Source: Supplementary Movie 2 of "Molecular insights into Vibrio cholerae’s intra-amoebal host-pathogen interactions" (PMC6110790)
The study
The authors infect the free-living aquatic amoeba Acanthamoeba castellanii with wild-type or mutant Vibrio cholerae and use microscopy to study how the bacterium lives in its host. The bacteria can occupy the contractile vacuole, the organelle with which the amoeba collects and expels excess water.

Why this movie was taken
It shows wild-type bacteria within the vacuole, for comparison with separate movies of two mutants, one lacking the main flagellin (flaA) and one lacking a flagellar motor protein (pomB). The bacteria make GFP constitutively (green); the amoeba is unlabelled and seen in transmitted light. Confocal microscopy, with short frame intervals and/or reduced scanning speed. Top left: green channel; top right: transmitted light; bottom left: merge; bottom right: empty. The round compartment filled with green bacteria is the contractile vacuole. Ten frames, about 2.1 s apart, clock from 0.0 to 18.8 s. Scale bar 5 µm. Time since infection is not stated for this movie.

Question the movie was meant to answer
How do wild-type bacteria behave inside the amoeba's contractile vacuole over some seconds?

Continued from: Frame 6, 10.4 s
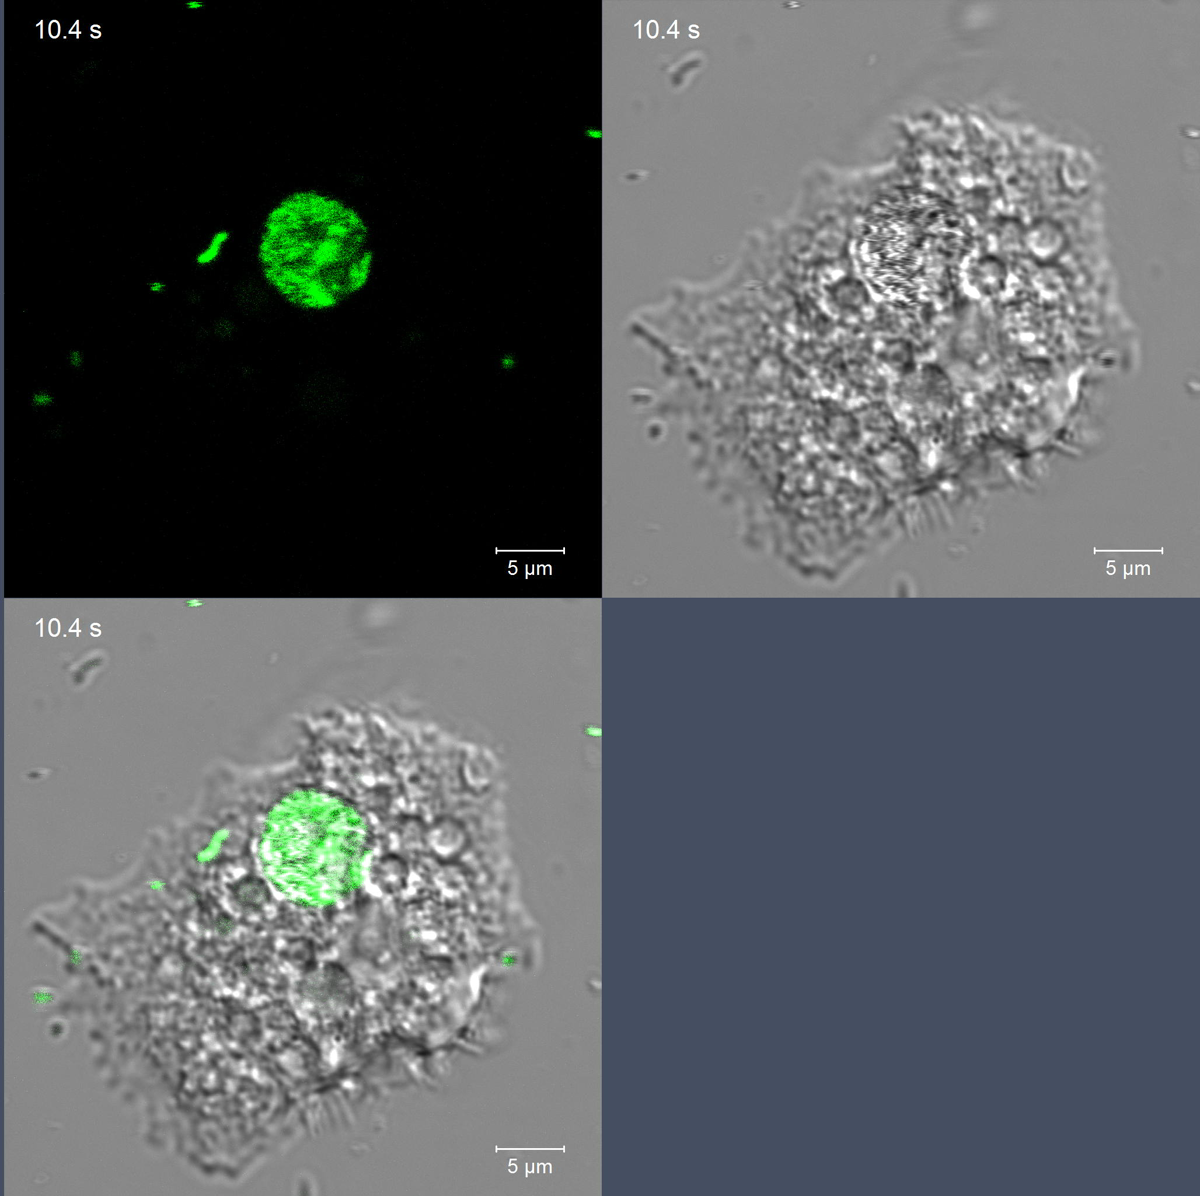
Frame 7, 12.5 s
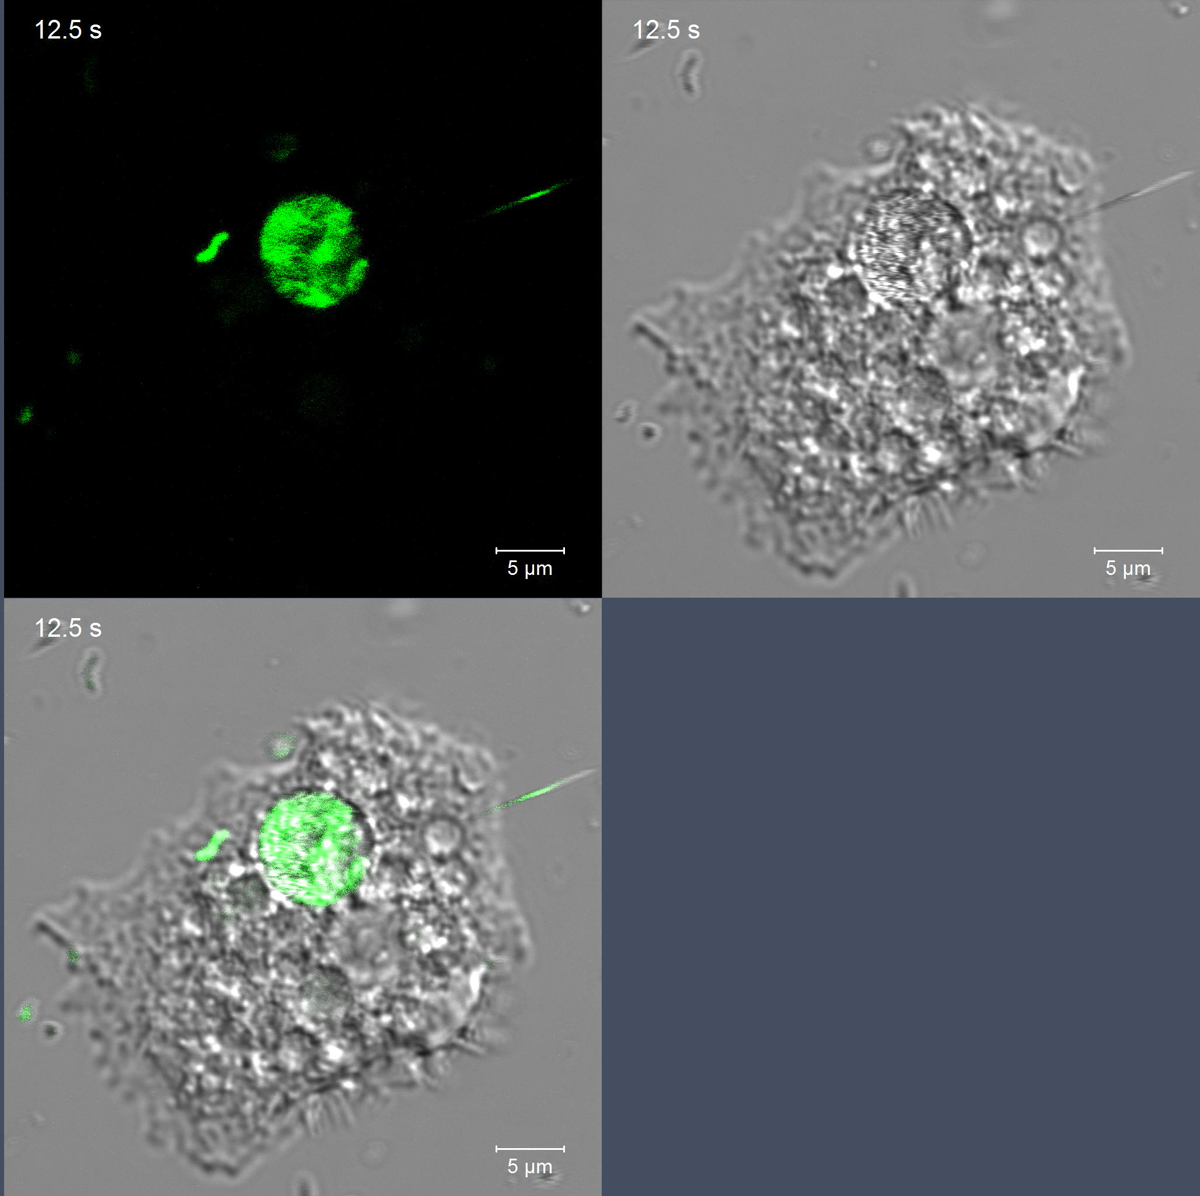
The wild-type bacteria are still swimming and regrouping within the vacuole. GFP has concentrated along the wall facing the curved rod, while the lumen beside the central patch on that side has thinned. The base crowd has flattened against the wall without gaining dense area, so it has not yet recovered from its collapse 2 s ago. The central patch, the thin zone beyond it and the small spot in that zone have all kept their places, so the regrouping is again confined mainly to the side facing the curved rod. Along the opposite wall, the patch is now a narrow strip about the size of one bacterium; with its long persistence, this hints that one or a few cells linger there, though none can be resolved. The vacuole has not emptied or clearly changed size.

Outside, a swimmer has left a thin, oblique trace about 8 µm long beside the amoeba. Its shallow slope implies roughly 50 µm/s or more if the scan filled the interval, far above diffusion. Its GFP peaks midway and fades toward both ends while the transmitted-light trace continues outward, so the cell probably crossed the confocal slice at an angle. The curved rod remains nearly still.

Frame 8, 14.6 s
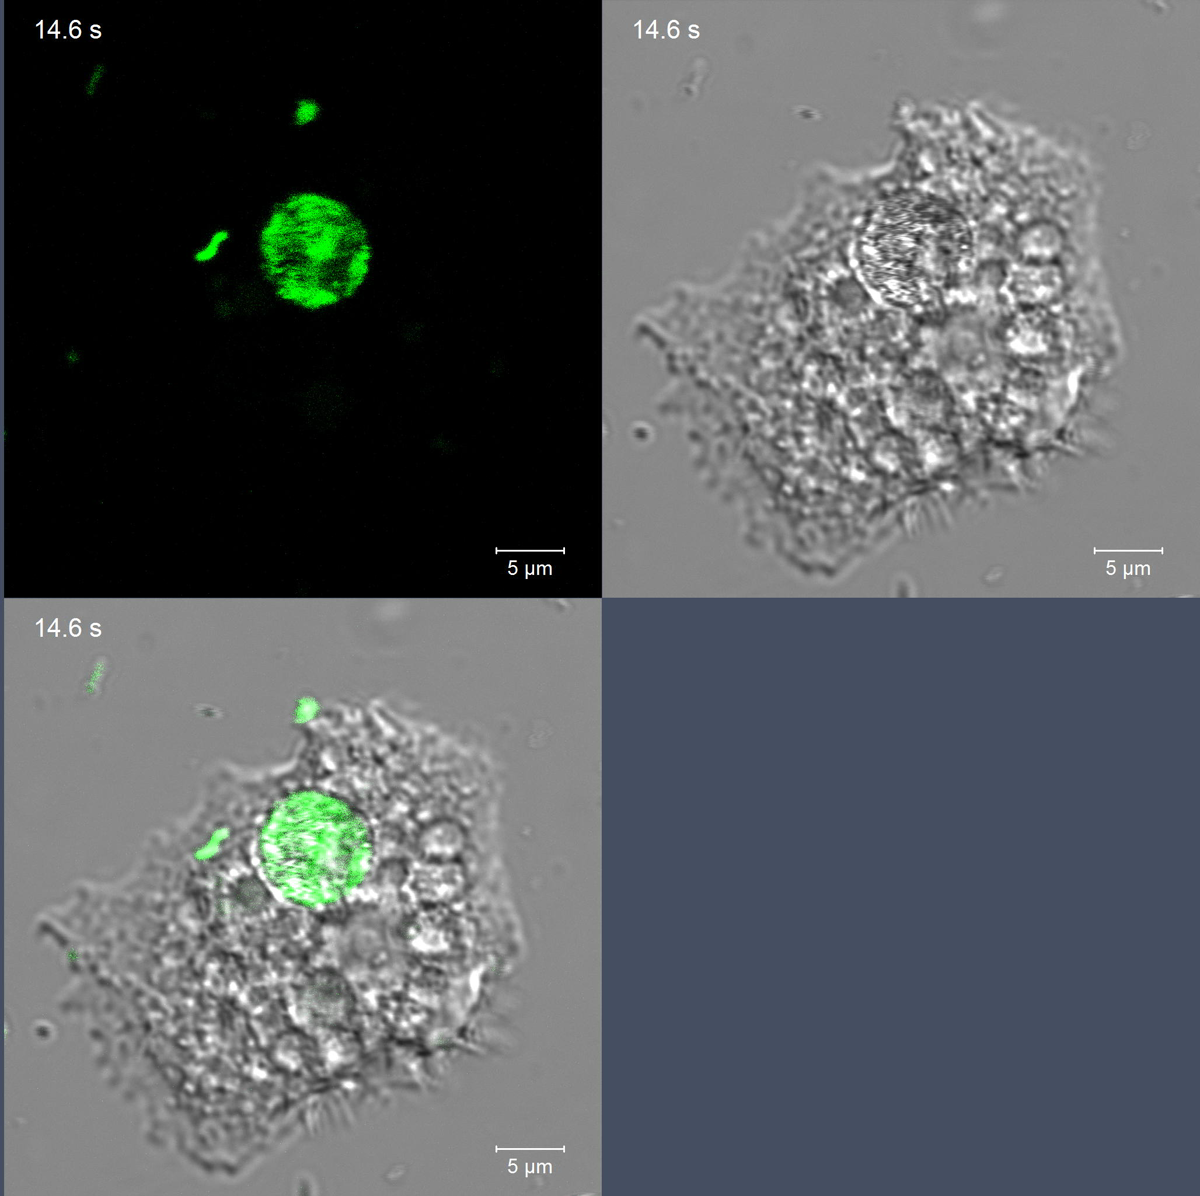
The wild-type bacteria are still moving and regrouping inside the vacuole. Within 2 s the dense GFP along the wall facing the curved rod has broken into fine streaks and the upper lumen has filled. The base crowd has spread toward the curved rod's side, regaining about half as much dense area again, which fits crowds that form and disperse. The central patch and the thin zone between it and the opposite wall have not changed, so slow cells or constant refilling remain possible there. The strip on the opposite wall has thickened and is about 4 µm long, which weakens my suggestion of one or a few lingering cells and fits a local crowd at the wall better. The vacuole remains full and about the same size.

The amoeba's cytoplasm is probably streaming: on the side away from the curved rod, further round vesicles have come into view beside one that was already clear at 8.3 s, while the spines at the cell margin are no sharper and have not moved. A small focus change could still contribute. Outside, the fast swimmer has left, and a bright compact bacterium has appeared at the upper margin, perhaps the faint cell seen nearby before. The curved rod is still held.

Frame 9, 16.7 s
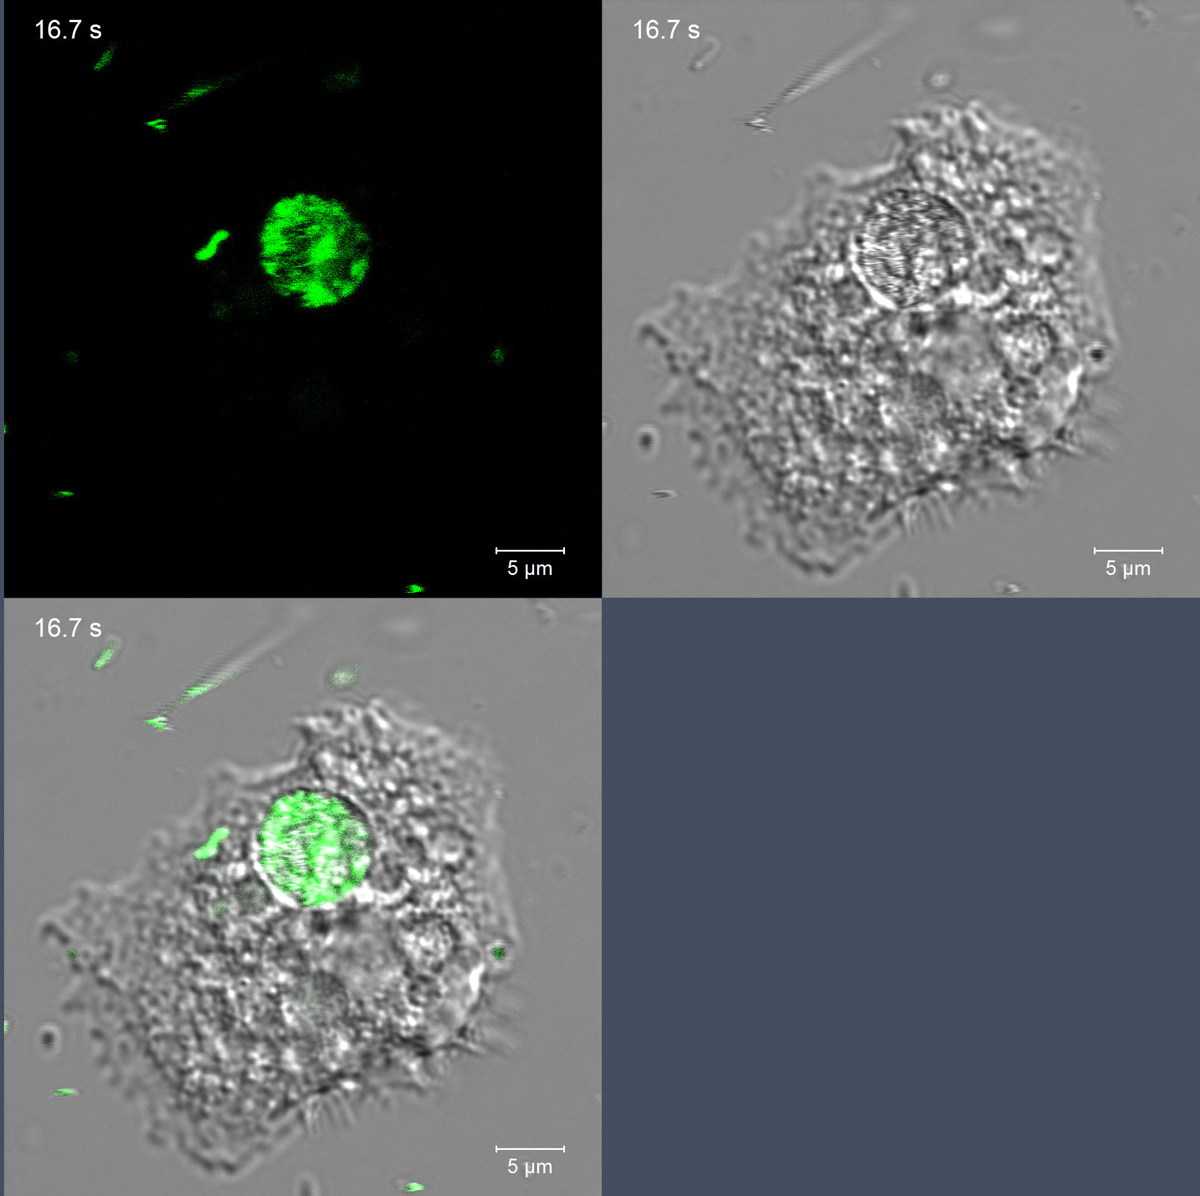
The wild-type bacteria keep swimming and regrouping inside the vacuole: within 2 s they have crowded along the upper wall facing the curved rod, while the lumen between that crowd and the central patch has thinned to fine streaks. The base crowd has lost its extension toward the curved rod's side but keeps a dense core, and the opposite wall strip has shrunk to a compact spot with a fainter tail. Edges of crowds thus come and go, while the central patch, the core of the base and the thin zone beyond the centre stay put. Slower or held cells, or constant refilling, remain possible in these fixed places. The vacuole stays full, with no sign of expulsion.

Outside, a swimmer has left an oblique trace about 14 µm long, implying roughly 30 µm/s if the scan filled the interval. GFP appears only along its lower part, so the cell probably swam into the confocal slice. A V-shaped cell at its end may be the same bacterium turning. The amoeba's vesicles have shifted together by roughly 0.5 µm while the spines at its margin have stayed in place, which fits cytoplasmic flow better than movement of the whole cell.

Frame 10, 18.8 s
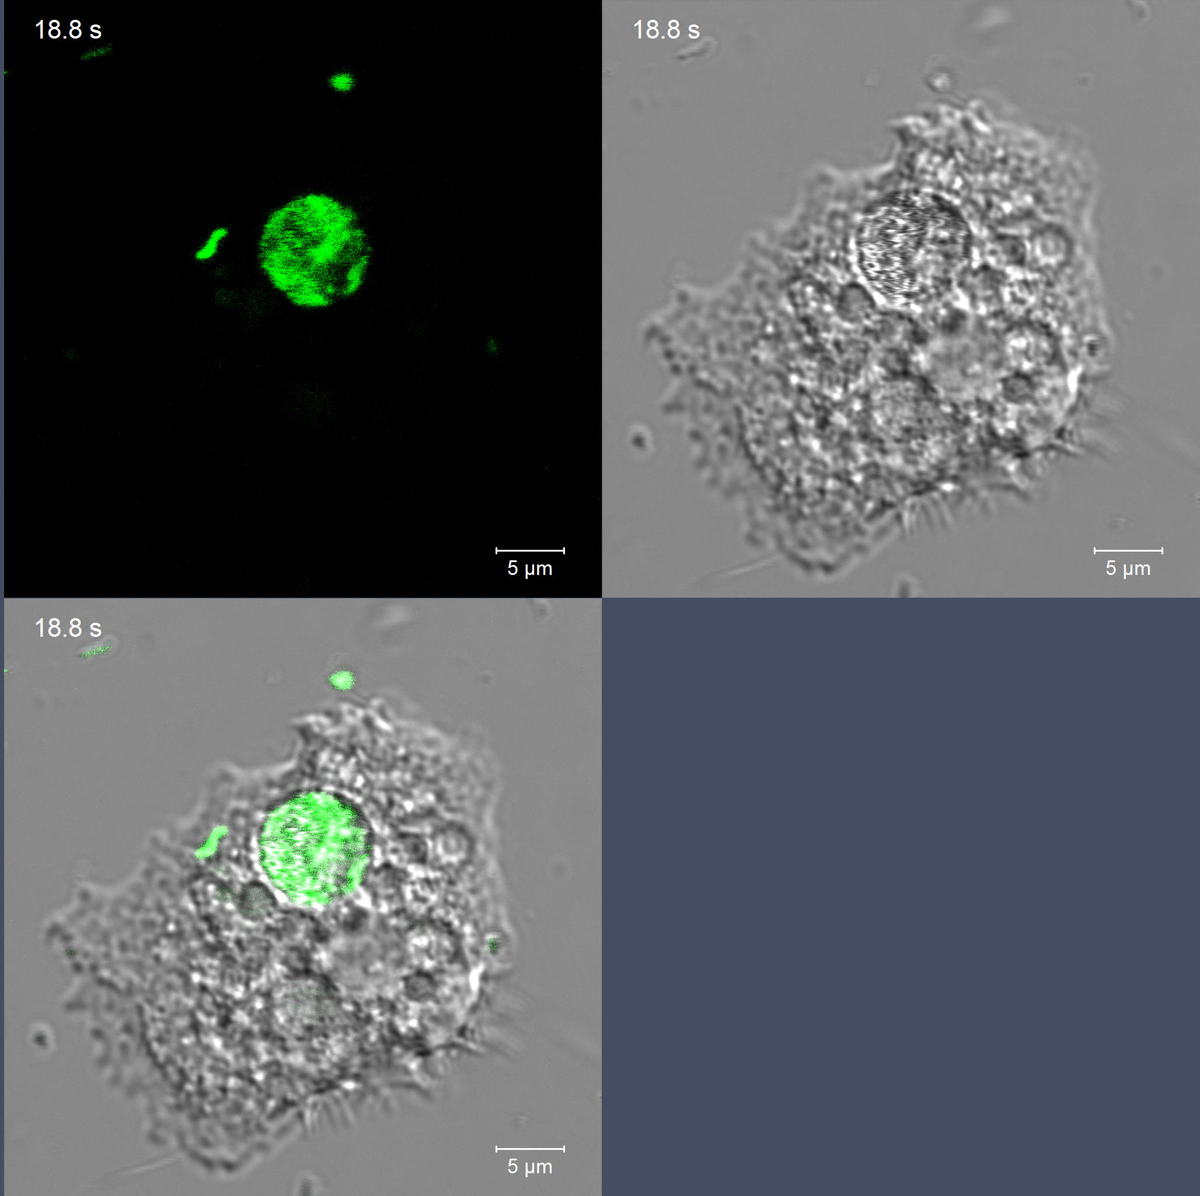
The wild-type bacteria end the movie still swimming and regrouping inside an intact vacuole. The crowd along the upper wall facing the curved rod has dispersed into fine streaks, while GFP has gathered at the top of the lumen in a band reaching the central patch. The base crowd again extends toward the curved rod's side, and the opposite wall spot has re-formed as a strip about 3 µm long. Crowds thus keep forming and breaking up within 2 s, but on a lasting background: the central patch, now joined to the band, and the thin zone beyond it are where they were at the start. The vacuole neither empties nor clearly shrinks over 18.8 s, too short to show that expulsion is blocked. Active swimming is the best reading, pending the flaA and pomB mutants.

The amoeba itself is slowly drawing in: since the start its two lateral edges have retreated by roughly 4 and 2 µm. Its vesicles have rearranged again rather than returning to their earlier pattern, so cytoplasmic flow is likelier than a wavering focus. Outside, the swimmer and V-shaped cell have left, and the faint cell near the upper margin has brightened almost in place, probably by moving into the slice. The curved rod is still held, having moved less than 1 µm in the whole movie.

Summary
Acanthamoeba uses its contractile vacuole to collect excess water and expel it. Here the organelle has become a bacterial compartment: GFP-expressing wild-type Vibrio cholerae fill a lumen about 8 µm across. V. cholerae swims with a polar flagellum that needs FlaA (PMC12607845) and is turned by a sodium-driven stator containing PomB (PMC4398553), so this fluid-filled lumen should allow swimming.

From 0.0 to 18.8 s the bacteria regrouped in every interval, mainly in the upper lumen and on the side facing the curved rod. GFP formed a band through the middle at 6.3 s and broke up by 8.3 s. The base crowd grew until 8.3 s, lost half its dense area by 10.4 s and spread again at 14.6 s, and crowds along the wall came and went until the end. Fine streaks in both GFP and transmitted light are consistent with cells moving between scan lines. A central patch, the core of the base and a thin zone toward the opposite wall kept their places throughout. Bacteria outside left traces of about 7 to 8, 8 and 14 µm at 4.2, 12.5 and 16.7 s, so this population includes fast swimmers. The vacuole kept roughly its size and was not expelled, while a neighbouring curved rod moved less than 1 µm.

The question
Wild-type bacteria move continually inside the vacuole, most probably by swimming. Half of the variation in the GFP pattern is a lasting arrangement; the other half is completely reshuffled within each 2.1 s, since what remains after removing the average pattern shows no resemblance from one frame to the next. The mutant movies, taken at the same interval, show the contrast. Bacteria lacking flaA appear as sharp, separate rods that hardly move (fine GFP pattern correlated 0.99 between frames, against 0.46 for the wild type). Bacteria lacking pomB are also resolved as rods and only shift slowly (0.86 between frames, falling to 0.64 after 17 s). Rapid mixing therefore goes with a working flagellum, and passive stirring by the amoeba is an unlikely cause. The still rod and steady vacuole outline agree.

The answer is limited by one vacuole per strain, of different sizes and packing. Individual wild-type cells in the vacuole cannot be followed, so their speeds, turns and the fraction moving are unknown. The swimmers outside show capability, not behaviour in the lumen.

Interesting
The mixing is uneven. On the side of the lumen away from the curved rod, a central patch, a small spot and a thin zone stay in place for 18.8 s, and transmitted light looks granular there rather than streaked. I am confident of this, but not of its cause. Slow, clumped or attached cells might sit there, swimmers might constantly refill the same places, or another organelle might indent the vacuole and leave less room. Bleaching the patch and timing GFP recovery, with a membrane label and a z-stack, would distinguish these.

The amoeba draws in its margins: its two lateral edges retreat by roughly 4 and 2 µm between 0.0 and 18.8 s, while the vacuole stays in place. The retraction is clear, but its cause is not. It could be ordinary shape change, early rounding or light stress. Longer, low-light movies of infected and uninfected amoebae would help separate these.

The S-shaped rod beside the vacuole barely moves, although other bacteria swim nearby. It may be trapped in a small compartment, stuck to the surface or close to dividing. Its near-stillness is certain, its location is not. A membrane label with a z-stack would place it, and a longer movie would show whether it divides.

